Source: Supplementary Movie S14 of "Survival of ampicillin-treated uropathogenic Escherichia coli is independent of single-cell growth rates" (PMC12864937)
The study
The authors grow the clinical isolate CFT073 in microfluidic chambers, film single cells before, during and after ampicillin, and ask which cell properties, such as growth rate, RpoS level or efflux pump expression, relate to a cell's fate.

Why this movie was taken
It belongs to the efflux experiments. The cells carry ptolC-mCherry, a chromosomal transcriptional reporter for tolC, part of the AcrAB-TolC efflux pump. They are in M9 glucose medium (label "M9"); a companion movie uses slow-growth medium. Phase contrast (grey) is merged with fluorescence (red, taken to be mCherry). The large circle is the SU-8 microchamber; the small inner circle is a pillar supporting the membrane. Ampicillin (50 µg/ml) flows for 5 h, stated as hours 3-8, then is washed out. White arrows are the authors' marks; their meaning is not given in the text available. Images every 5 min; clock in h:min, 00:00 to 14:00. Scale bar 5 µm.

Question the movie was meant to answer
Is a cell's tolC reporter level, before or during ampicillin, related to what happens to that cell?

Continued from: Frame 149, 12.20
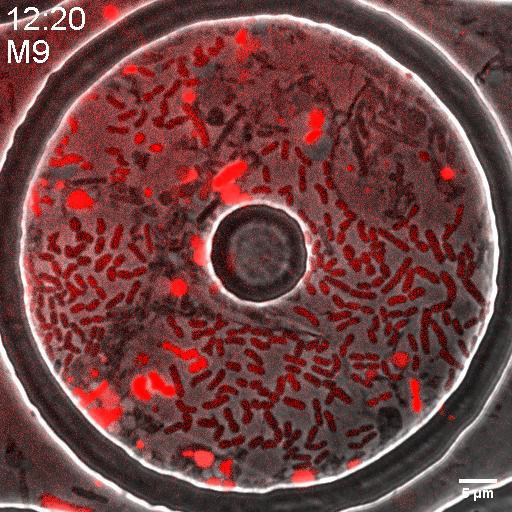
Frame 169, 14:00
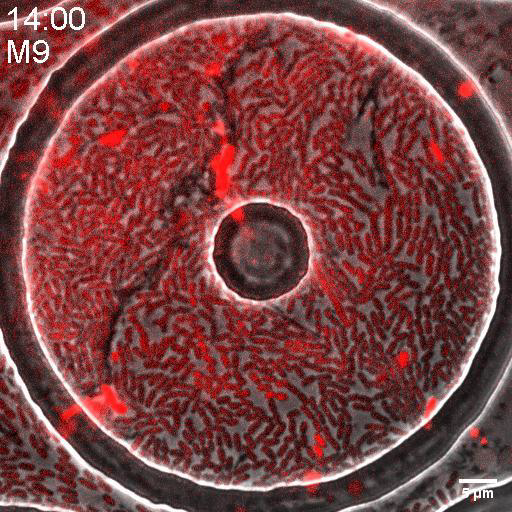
The survivors' descendants now fill the chamber. Over 100 minutes, the four expanding groups merge into a nearly continuous layer of regular rods, consistent with about two more doublings, though crowding prevents a reliable count. Growth pressure aligns neighbours and sweeps ghosts into narrow seams where colonies meet. It also carries bright bodies into the seam above the pillar or against the chamber wall. The bright sphere left of the pillar deforms there by 13:10 and is a small remnant by 13:45, probably ruptured.

One bright lineage recovers late. Below the pillar, the strongly mCherry-positive cell with the bulb and tail dims after 12:35 and is replaced by several moderately bright rods, consistent with division diluting its reporter. This cell came from a dim lobed body, turned bright while it failed to divide, and dims again as it divides, so its reporter level followed its division state rather than fixing its fate. Its bright sisters against the lower-left wall do not visibly divide.

In this chamber, high *tolC* reporter neither guaranteed survival nor necessarily prevented recovery. Most regrowth came from dim, wall-damaged survivors, but many dim cells died too, and one movie cannot establish cause.

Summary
Drug-free *E. coli* rods build wall and divide about every 50 minutes (00:00-02:55). In the upper groups *tolC* reporter settles to a steady level; the ovoid lower group mostly dilutes what it began with. Ampicillin is labelled by 03:10, bulges appear by 03:30 and the first ghost at 03:35. Growth then outlasts division: rods reach 8-12 µm and bulge, while ovoid cells round up, consistent with PBP inhibition. Weakened envelopes fail cell by cell, mostly within one five-minute step, releasing mCherry. Several non-elongating cells become very bright, yet many of these lyse.

A few dim, wall-damaged cells keep growing in ampicillin as lobed bodies, at least from 06:10, doubling in area about hourly with little change in mCherry per area. After washout (M9 by 08:05) lysis continues, probably because PBP and wall damage persist, but the lobed bodies pinch into pieces from 08:45 and fragment until 09:50. The pieces multiply by 10:30 and regain rod shape and near-pre-drug doubling by 11:25-12:20. Four such lineages fill the chamber by 14:00.

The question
Partly. During ampicillin, reporter level did not predict immediate survival: bright and dim cells coexist at 06:30, and cells of both kinds lyse by 07:50. The bright rods I followed at the pillar died, one during treatment and one by 09:00. All four regrowing lineages lead back to lobed bodies with unremarkable reporter, near the chamber's median at 07:20 and roughly twice the pre-drug level; what set them apart was growth under drug. Afterwards, sister pieces of one body became bright when they failed to divide, and one dimmed again on dividing (10:00-13:45). High signal thus goes with arrest, and this is not evidence that low *tolC* expression protects. A companion movie with an RpoS-mCherry reporter shows similar very bright arrested rods, so brightening is not peculiar to *tolC*. For levels before the drug, the answer stays open. At 00:00 the lower chain and the arrowed upper pair are equally bright. By 03:30 the lower group is dimmest, and none of the regrowing lineages could be traced to it, but it also differs in shape. All four arrows sit on upper founders; I could not trace single founders through to survivors. Quantified lineages from many chambers are needed.

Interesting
1. Survivors grew in ampicillin as lobed, apparently wall-deficient bodies, then divided irregularly and regained rod shape (06:10-11:25). The largest parts burst while shed pieces regrew. This resembles L-form growth and reversion seen elsewhere after penicillin [PMC7991099] and the loss of division in the largest *E. coli* protoplasts [PMC6463199]. I am confident of the sequence, less so of wall loss. Test: label wall with fluorescent D-amino acids, vary osmolarity and chamber height, and block wall synthesis after washout.

2. Cells became bright after elongation or division stopped, even after washout and among sisters of dim dividing rods (10:00-11:25). Brightness may mark arrest rather than efflux. I am fairly confident; thickness and phase changes contribute. Test: add a constitutive second fluorophore, a short-lived *tolC* reporter and an efflux-dye assay.

3. Ovoid cells in the lower group tended to become spheres, whereas upper rods filamented first (03:30-05:15). Pre-existing wall or division state could steer the damage response. Confidence is low: the groups differ in location and possibly lineage. Test: track lineages by width before treatment, and compare PBP2 and PBP3 inhibition using mecillinam and aztreonam.

